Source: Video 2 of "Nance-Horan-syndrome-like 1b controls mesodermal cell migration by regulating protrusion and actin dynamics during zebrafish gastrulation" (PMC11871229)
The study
Nhsl1b is related to NHSL1, a protein that binds the Scar/WAVE complex, which drives branched actin assembly in cell protrusions. The authors change nhsl1b levels in zebrafish embryos and examine mesodermal cell migration during gastrulation.

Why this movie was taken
It shows the tracking of individual mesodermal cells in live embryos. Left panel: embryo injected with a control morpholino (MO Control). Right panel: embryo injected with a morpholino against nhsl1b (MO Nhsl1b), which knocks the gene down. Both are Tg(tbx16:EGFP), which labels mesodermal cells (green); H2B-mCherry labels all nuclei (apparently the magenta). White spots mark tracked nuclei and yellow lines are their tracks; the last frame shows tracks alone. Embryos were mounted laterally and imaged by two-photon microscopy at 28 °C. Lateral mesodermal cells were tracked for 1 hour from early gastrulation (60% epiboly), with images every 1 or 2 min; the exact interval here is not stated. No clock or scale bar value is given, and the orientation is not labelled.

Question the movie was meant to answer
How do individual mesodermal cells move in control and nhsl1b morpholino embryos, and do their tracks differ?

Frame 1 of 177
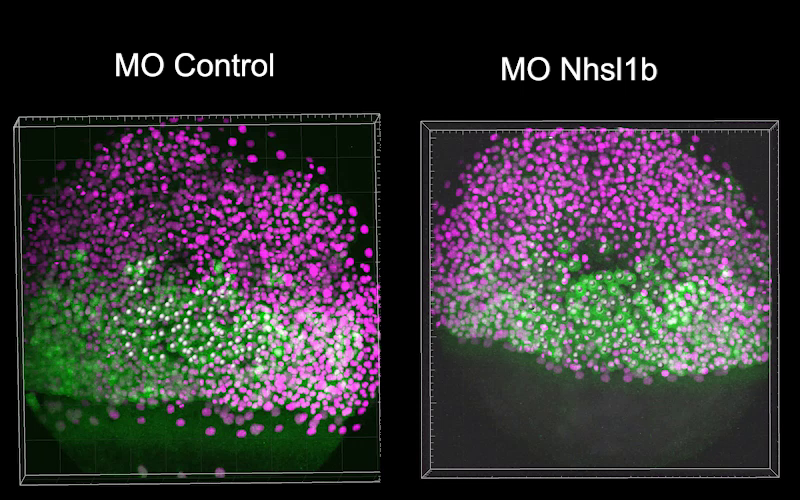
These are two zebrafish gastrulae in side view, each a cap of cells spreading over the yolk. At the cap's margin, mesodermal precursors dive inward, then crawl back between the overlying ectoderm and the yolk toward the animal pole; lateral cells later turn dorsally. From other work, these cells pull themselves along with actin-rich protrusions, where Scar/WAVE activates Arp2/3 to build branched actin. Nhsl1b probably acts in that machinery, so knocking it down tests whether mesodermal cells still move as fast and as straight.

In both embryos, tbx16:EGFP marks a broad mesodermal band along the margin, while H2B-mCherry nuclei with little EGFP, presumably mostly ectoderm, fill the animal side. Scattered nuclei just beyond the margin are probably in the yolk syncytial layer or the enveloping layer. The knockdown embryo has therefore made tbx16-expressing mesoderm, and the tracked cells have probably already internalized. Its front cells border a cell-poor gap, with a few EGFP-positive cells lying separately ahead; the control also has a small tracked group on the animal side of its band.

Tracking has only begun, so this frame shows starting positions and not movement. The embryos' slightly different tilt and labelling make their band shapes a poor measure of migration.

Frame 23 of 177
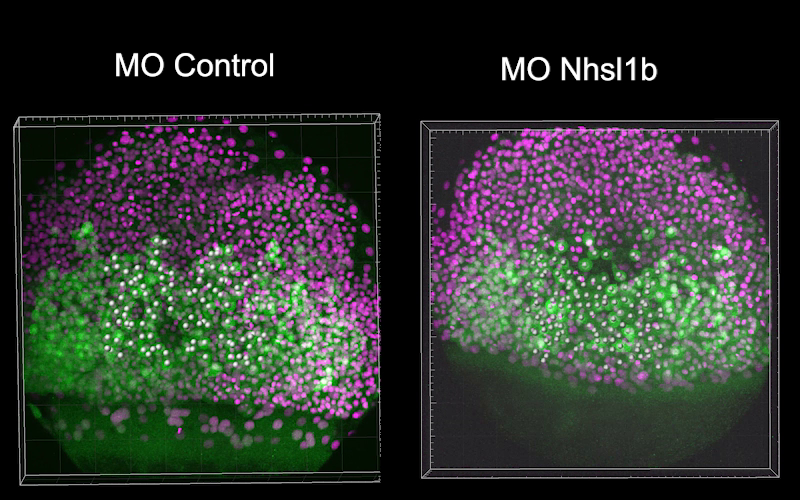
In both embryos the internalized mesoderm is now crawling toward the animal pole, so Nhsl1b knockdown has not stopped migration. In the control, the tracked leading group and an EGFP-positive cluster to one side both climb steadily into territory where H2B-mCherry nuclei showed little EGFP. Cells behind follow as a fairly continuous band, although small cell-poor pockets open within it. H2B-mCherry also dims there, which makes EGFP look more widespread, so the displaced nuclei are the safer evidence.

In the knockdown, front cells surge into the gap, and two cells at its flank climb well ahead behind pointed, EGFP-filled tips, so cells lacking Nhsl1b can still form directed protrusions. Both then slow and round up. By now several bright, rounded-looking cells sit loosely ahead while a gap still separates them from the main band. Short-lived protrusions could cause this, as could reduced cohesion or low cell density there. Meanwhile epiboly runs opposite to mesoderm migration: ectodermal nuclei slide vegetally in both embryos, more than twice as fast in the knockdown panel, so its mesoderm is probably carried back more strongly.

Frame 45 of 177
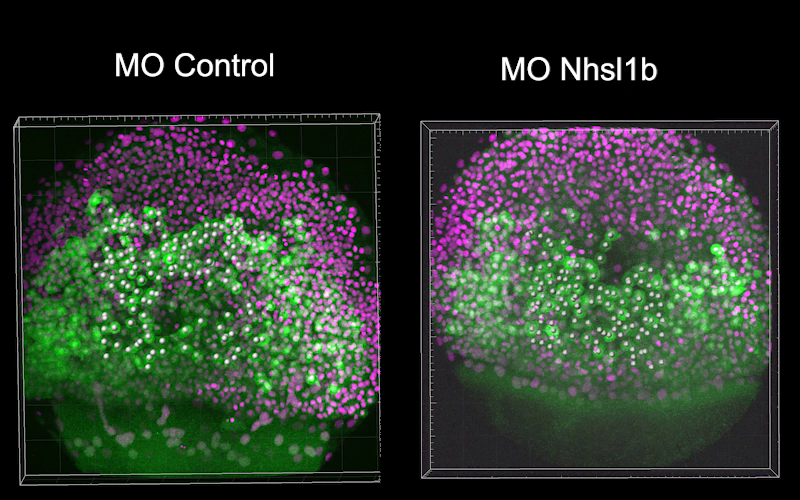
The control mesoderm now advances as a joined front: leading clusters that projected separately have climbed animalward, and cells between them have caught up to form a nearly continuous arc. Trailing cells near the margin gain little ground, so the tracked population stretches and its central cell-poor pocket widens. Probably the leaders crawl actively while epiboly offsets much of the followers' progress; large, pale H2B-mCherry bodies beyond the margin, probably yolk syncytial nuclei, also shift vegetally.

Knockdown cells keep migrating too. One flank of the main band has climbed beside the gap, linking up with some of the cells ahead and narrowing it, yet a hole remains and its front stays ragged. Some isolated cells ahead are rounded, but others on the gap's edge put out brief pointed tips. This weakens any idea that the early gap was a fixed barrier, and fits less coordinated or slower advance, though sparse starting density could still explain it. Knockdown ectoderm keeps sliding vegetally more than twice as fast as in the control panel, through epiboly or a slight roll of the embryo, so net displacement understates crawling in both embryos, and more so in the knockdown.

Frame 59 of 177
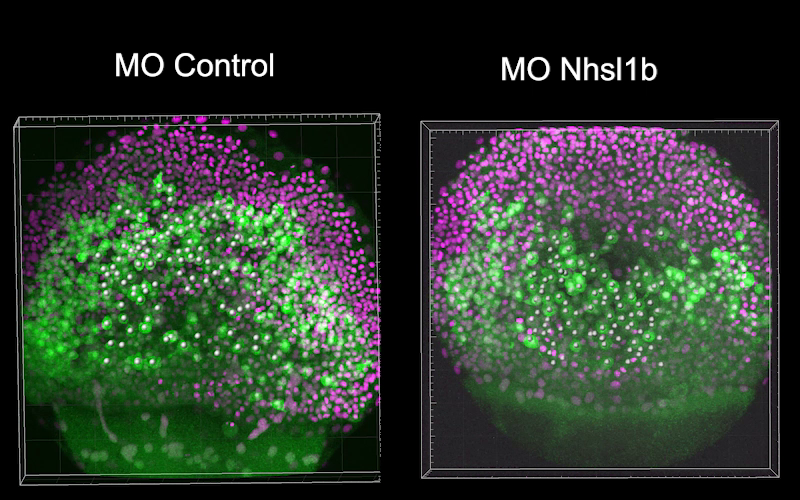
The two embryos now diverge more clearly: control leaders keep climbing toward the animal pole, whereas the tracked part of the knockdown front makes little net progress. In the control, a small group pushes ahead of the arc and ends in a tapered, EGFP-filled tip, probably a protrusion, while the arc behind it also advances. Its trailing cells hold position near the margin, rounded and more widely spaced, so the mesoderm keeps stretching. Fewer nuclei carry tracking spots at the front, but EGFP-positive cells remain there, so this reflects tracking and not cell loss.

In the knockdown, several isolated cells ahead of the band stay nearly in place and the gap remains open, although the flank outside the tracked region climbs a little and sends out elongated cells. The ectoderm above slides vegetally faster than before, again about twice as fast as in the control, so cells that hold position are probably crawling just hard enough to offset it. Nhsl1b loss may weaken protrusions, but this can't be assumed: in mammalian cells, losing NHSL1 stabilises lamellipodia and raises speed and persistence (PMC8478917). Reduced cohesion or sparse starting density also remains possible.

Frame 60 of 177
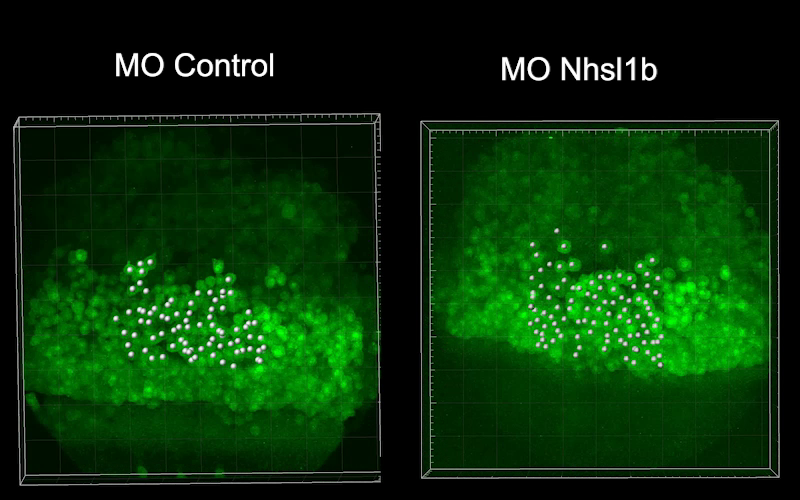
The mesodermal cells have not retreated: the movie has returned to the start of migration, now showing tbx16:EGFP without H2B-mCherry. Tracked nuclei again lie in a compact band near the margin, so the abrupt shift from the previous frame carries no biological speed.

Without the nuclear signal, cell shapes at the mesodermal front are easier to read. In the control, several cells in the small leading group and one farther along the front already have pointed, EGFP-filled tips facing away from the band, probably protrusions used for crawling. In the knockdown, cells ahead of the band look mostly rounded, but the first pass showed two flank cells soon climbing behind pointed tips, so rounding here is a momentary state and not proof that protrusion is lost. The dim gap ahead of the knockdown band is present from the start, so starting arrangement contributes to it. Faint EGFP also extends into animal-side cells in both embryos, so brightness alone does not define mesoderm.

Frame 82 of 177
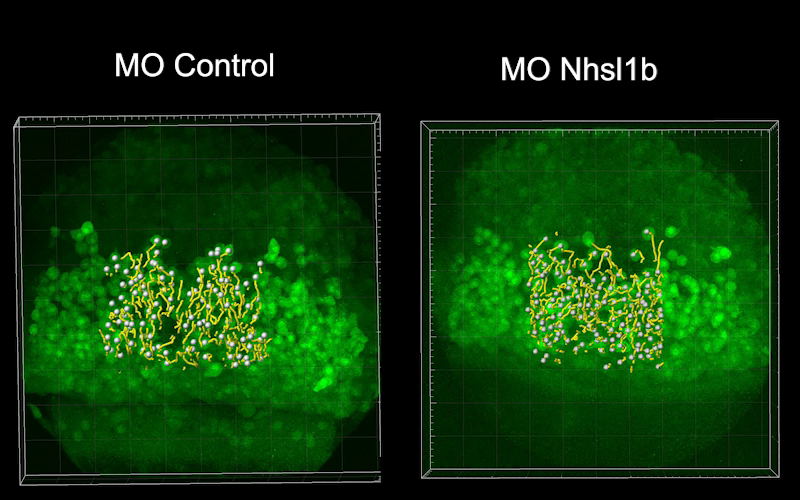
Control mesodermal cells climb animalward with shared direction, while Nhsl1b-knockdown cells start off animalward, then slow and lose most of their common heading. This is the same early stretch of migration, now with drawn tracks. In the control, most front and mid-band tracks run long and nearly parallel; cells nearest the margin leave short, bent tracks, so the population stretches, and its streams part around the central cell-poor pocket. An untracked cluster beside them sharpens into a pointed tip, probably a protrusion.

Knockdown tracks are shorter and kinked, and cells around the gap often veer sideways; their paths are about a quarter slower than the control's, with nuclei of similar width in both panels. Part of this comes from the faster vegetal slide of the whole tissue: measured against the ectoderm, knockdown cells still climb at roughly four-fifths of the control rate. Two flank cells climb far and straight behind tapered tips, so directed protrusion is not abolished. One stops and rounds up; the other keeps its EGFP but loses its marker as it crosses the straight side of the tracked block. Cropping therefore does cut off sideways-moving cells.

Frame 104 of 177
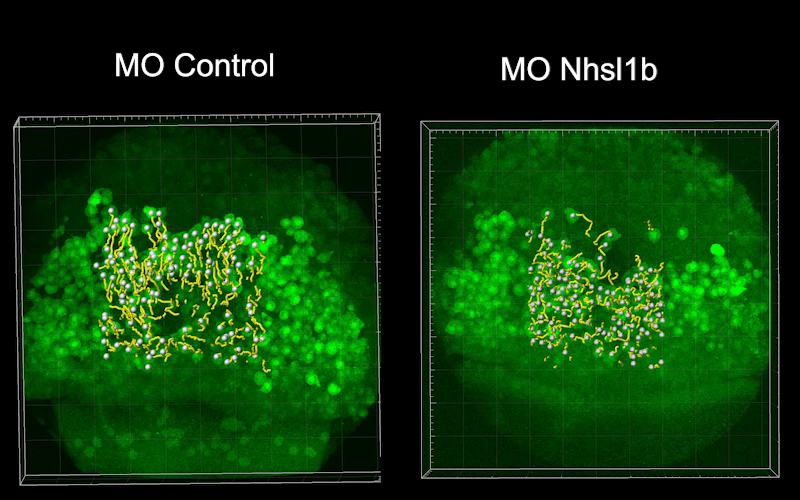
Control mesoderm turns its separate leading streams into a shared front, while the Nhsl1b-knockdown band moves a great deal internally but gains little ground. In the control, cells between the two leading clusters climb until they nearly fill the notch, and front cells extend pointed, EGFP-filled tips animalward, consistent with directed protrusions. Their tracks stay long and roughly parallel. Cells near the margin instead leave short, often sideways tracks, so the central pocket widens as leaders pull away from followers.

In the knockdown, most tracks within the band remain short and tangled, and its front keeps a deep notch. Two cells ahead of it do travel far: one climbs and then turns sideways, its pointed tip swinging round with it, and the other heads obliquely, so some cells do steer differently. Yet the tissue above is sliding vegetally more than twice as fast as in the control. Relative to it, knockdown cells climb at about three-fifths of the control rate with only moderately less straight paths, so slower crawling matters at least as much as poor steering. The untracked flank also climbs modestly. A flank cell that had climbed straight loses its marker but stays visible and rounded, so it has stalled.

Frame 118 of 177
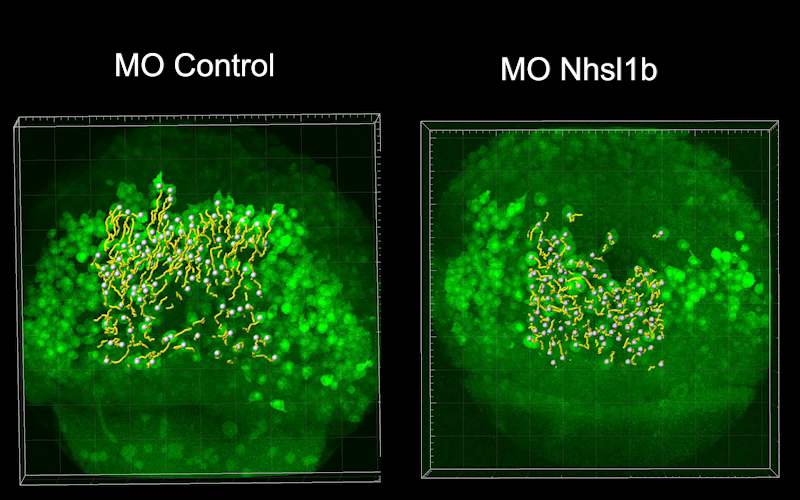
Control mesoderm keeps advancing as a front, while tracked Nhsl1b-knockdown cells hold their ground or slip back toward the margin. In the control, a small group surges ahead of its neighbours behind a sharpening EGFP-filled tip, and several other front cells form animalward points, consistent with protrusion-led crawling. Behind them, mid-band tracks tilt obliquely, perhaps as cells fill the former notch or begin dorsal convergence; without a labelled axis these can't be separated. A few untracked, elongated EGFP-positive cells stray vegetally beyond the band, so not every control cell follows the stream.

In the knockdown, the notch persists, and more tracked steps now point vegetally than animalward. Overlying ectoderm slides the same way faster still, so most cells are probably crawling animalward against a carrying tissue, but too slowly to win. Cells ahead that had travelled far leave only short tracks, so they have slowed or stalled. Yet the untracked flank climbs and shows pointed tips, so protrusions still form. Cells lacking the guidance signal Toddler are likewise dragged along by epiboly (PMC9473572), so weak crawling and weak guidance would look alike here.

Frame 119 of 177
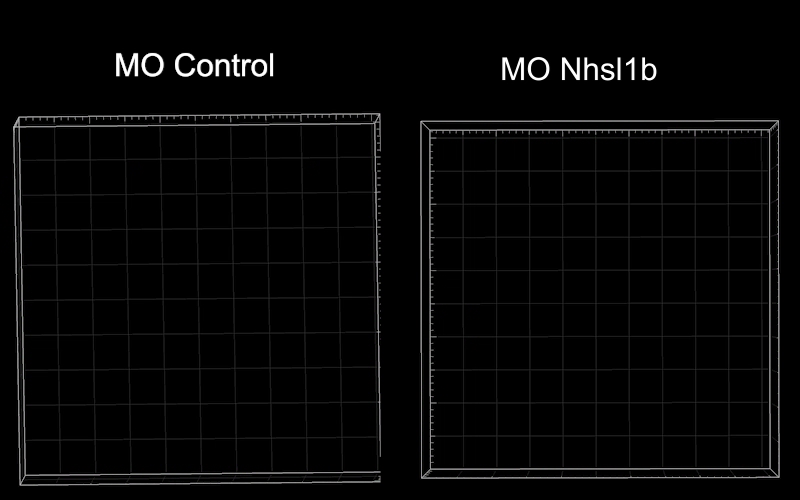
The mesoderm has not vanished or died: tbx16:EGFP and the nuclear markers disappear from both embryos in a single frame, far too abruptly for any cellular process. The movie has probably returned to the start of migration, now to show tracks alone, and no cell has yet moved far enough to leave one. This empty frame therefore says nothing about migration in either embryo.

Each earlier pass through the migration lasted 59 frames, so if a pass spans the full hour, images were probably taken about every minute. At that pace, the control front climbed and the knockdown band turned over within itself over tens of minutes, which is plausible for crawling mesodermal cells. Tracks alone should make path direction and straightness easier to compare, but they will hide the protrusions, cell contacts and gaps needed to separate poor steering from reduced cohesion or sparse cells.

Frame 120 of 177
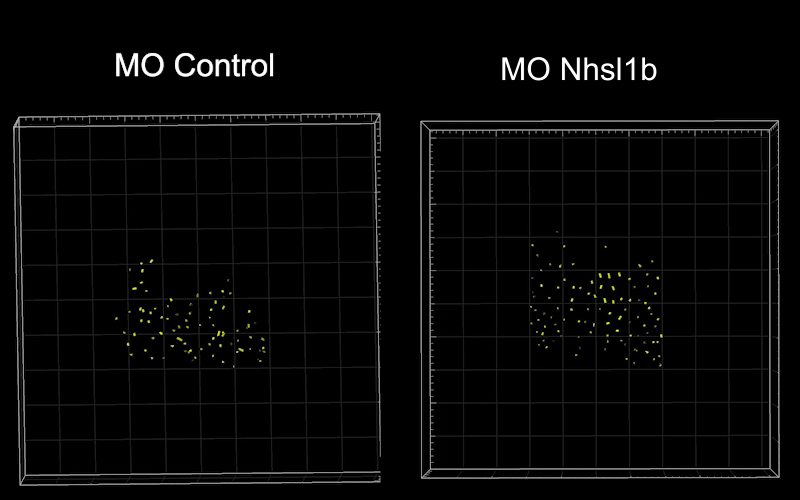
The tracked mesodermal cells have taken their first steps again, so each yellow mark is one imaging interval of movement. The marks appear in both embryos at once and lie in the starting arrangement seen before. This supports a restart with tracks alone and rules out cells newly arriving or dividing. Each step is tiny, as expected for a crawling cell over a minute or two, and marks this short can't separate directed migration from jitter or show which embryo moves straighter.

The starting layout does matter. Control cells form a broad band near the margin with a small group already ahead, whereas knockdown cells fill a deeper block with a sparse animal edge. That block has straight sides from the first step, so they probably reflect which cells were chosen for tracking and not a barrier to migration. If tracking also stops at those edges, knockdown cells that travel sideways would leave artificially short tracks.

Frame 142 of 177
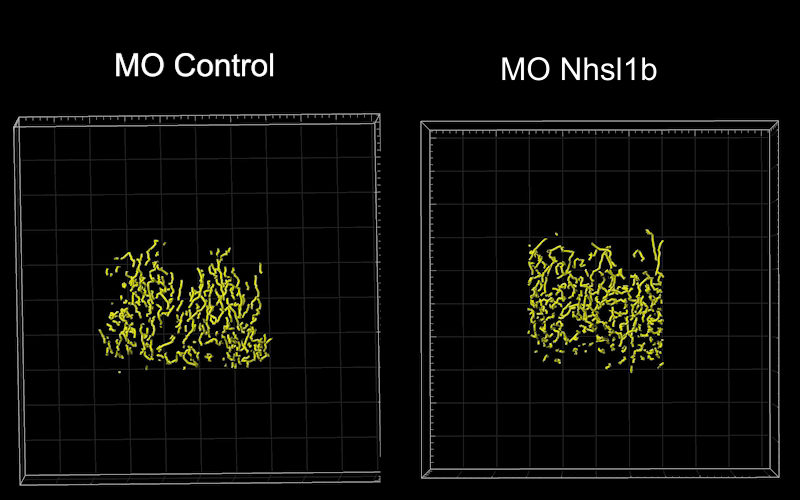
Control mesodermal cells turn their small steps into sustained animalward travel, whereas Nhsl1b-knockdown cells keep moving but convert less of that motion into progress. Control mid-band tracks lengthen into two broad, roughly parallel streams. Followers close up behind the leaders, while cells near the margin, especially at one corner, wind in short, tangled paths.

Knockdown cells at the edge of the gap begin with steps that mostly share an animalward heading, the surge that fills the gap's lower part. That shared heading then fades as paths bend sideways, and short, kinked segments fill the block while its animal edge barely advances. Slower crawling, protrusions that don't hold an orientation, crowding or weak guidance could each do this. The paths are also drawn in a frame where this embryo's tissue slides vegetally faster than the control's, which shortens and scatters the tracks of cells that crawl slowly against it. A few cells, notably two at the flank, still climb far and straight.

No knockdown track crosses the block's straight sides, so sideways-moving cells are cut short. Tracks also multiply in both embryos, probably as cells enter tracking or broken tracks restart, so their density doesn't measure proliferation.

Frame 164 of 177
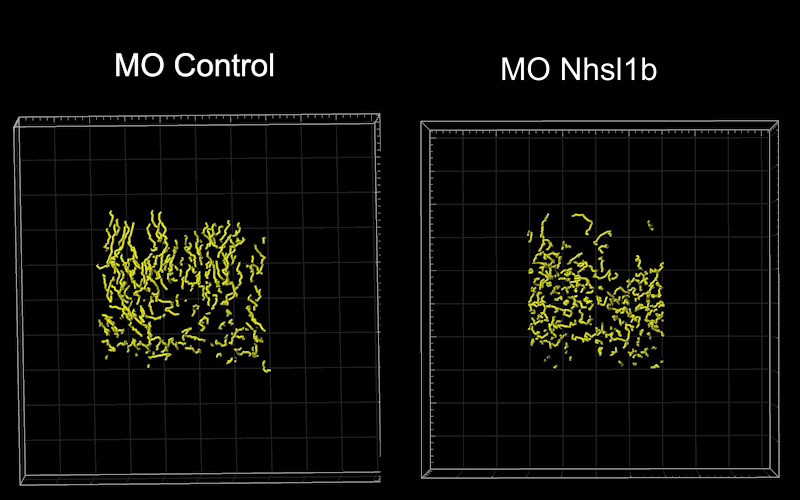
Control mesodermal cells now separate into fast, aligned leaders and slow followers, while Nhsl1b-knockdown cells keep moving but share little direction. In the control, the lagging flank surges late: its cells lay down long, nearly parallel animalward paths and join the other streams in a broad front. Cells near the margin increasingly travel along it instead, and the poorly tracked zone between the two groups widens, probably because steering improves once cells leave the crowded margin, or because dorsal convergence begins there.

In the knockdown, short, kinked paths still fill the band, and part of its animal edge falls back, through vegetal drift, expired tracks or lost tracking. The embryo's ectoderm slides vegetally through this stretch more than twice as fast as the control's, so drift alone probably accounts for part of the missing advance. Of the few cells ahead, one climbs and then hooks sideways, so it can still move after leaving the animalward heading. The straight-climbing flank cell leaves only a remnant; the EGFP pass showed it still present and rounded, so it has stalled and its track has lapsed.

Control tracks now also stop along fairly straight sides, so cropping probably affects both embryos, and more strongly the narrower knockdown block.

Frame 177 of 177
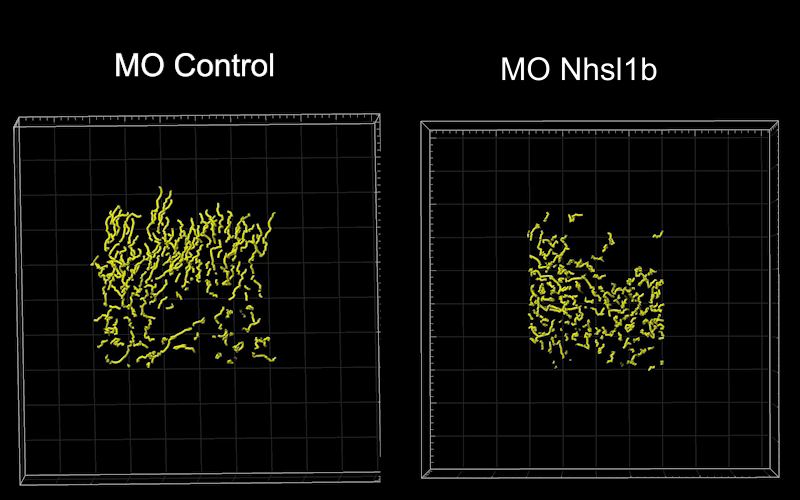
Control mesodermal cells finish as an advancing, aligned sheet, while Nhsl1b-knockdown cells are still moving with little net gain. In the control, a leading pair climbs well ahead and mid-band paths lengthen and tilt obliquely together, filling the space between streams. Most leaders bend toward the same flank, so early dorsal convergence now seems somewhat likelier than gap-filling alone, though the axis is unlabelled. The zone behind them empties further as leaders outrun followers. Near the margin, what looks like one long oblique path is several short tracks laid end to end, and the cells that made it moved sideways and toward the margin, not with the leaders.

Knockdown paths stay short and variously oriented, with no comparable stream forming. The cell that hooked sideways leaves only a short track, and the earlier pass shows it in place, so it has stalled. Motility is retained but slower; measured against the sliding ectoderm, knockdown cells still head animalward at about half to three-fifths of the control rate, so lost direction is only part of the deficit. The tracks can't show actin or exclude cohesion or guidance defects, and cropping and one embryo per condition limit comparison.

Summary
During gastrulation, internalized mesodermal cells crawl animalward beneath the ectoderm while epiboly carries the margin vegetally. In other work, Scar/WAVE-driven branched actin powers the protrusions; actin is not seen here. The movie shows one migration period three times (frames 1–59, 60–118, 119–177). If each pass spans the stated hour, a frame is about a minute.

Control cells start as a band near the margin with a small group ahead. By about 22 minutes the leaders are climbing, by about 44 the front is a nearly continuous arc, and by the end leaders travel along long, aligned paths with pointed, EGFP-filled tips. Cells near the margin lag and wander, so the population stretches and a poorly populated pocket widens behind the leaders.

Nhsl1b-knockdown cells also form tbx16-positive mesoderm. They first surge animalward into a gap ahead of them, two flank cells climbing straight behind pointed tips, but then slow, and their paths kink and scatter. Their front stays notched, and late in the hour tracked cells slip slightly vegetally. Ectoderm in this embryo slides vegetally about twice as fast as in the control.

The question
The tracks differ. Control cells away from the margin move mainly animalward along fairly straight, parallel paths; knockdown paths are about a quarter or more slower, shorter and kinked, with little shared heading after the first minutes (frames 82, 104, 142, 164, 177). Some of that contrast is tissue movement, whether epiboly or a slight roll of the embryo. Measured against the ectoderm, knockdown cells climb at roughly four-fifths of the control rate early and half to three-fifths later, with paths only moderately less straight. So slower animalward crawling is the firmest difference; loss of direction is real in the raw tracks but smaller than they suggest.

Another movie of the study, with clock and scale bar, agrees: its control front advances about 75 µm in 58 minutes and its knockdown front about 40 µm. Cropped tracking regions, broken tracks and one embryo per condition here still limit the comparison, and the cause, whether protrusion, cohesion or guidance, remains open.

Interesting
Slower mesoderm is not what mammalian work would simply predict: cells lacking NHSL1 move faster and more persistently, with more stable lamellipodia and more Arp2/3 activity (PMC8478917). Nhsl1b may act differently in mesoderm, or over-stable protrusions may hinder cells in tissue. Confidence in the contrast is moderate, in its cause low. Following actin and protrusion lifetime in transplanted single cells would test this.

Control leaders migrate straight while cells near the margin wander (frames 104, 177). Steering may improve after cells leave the margin, or the groups may differ in stage or depth. I am confident of the pattern, not the cause. Photoconverting margin cells and following them in 3D would test whether the same cells change behaviour.

A gap ahead of the knockdown mesoderm exists at frame 1 and persists, with isolated cells beyond it, while the untracked flank climbs and forms pointed tips (frame 118). The knockdown embryo in the other movie also has a dark gap ahead and a few isolated cells, which its control lacks. Earlier internalization, cohesion or uneven knockdown could explain it. Confidence in the gap is high, in its link to Nhsl1b moderate to low. Imaging many embryos from internalization onward, with a cadherin reporter and mRNA rescue, would separate these.

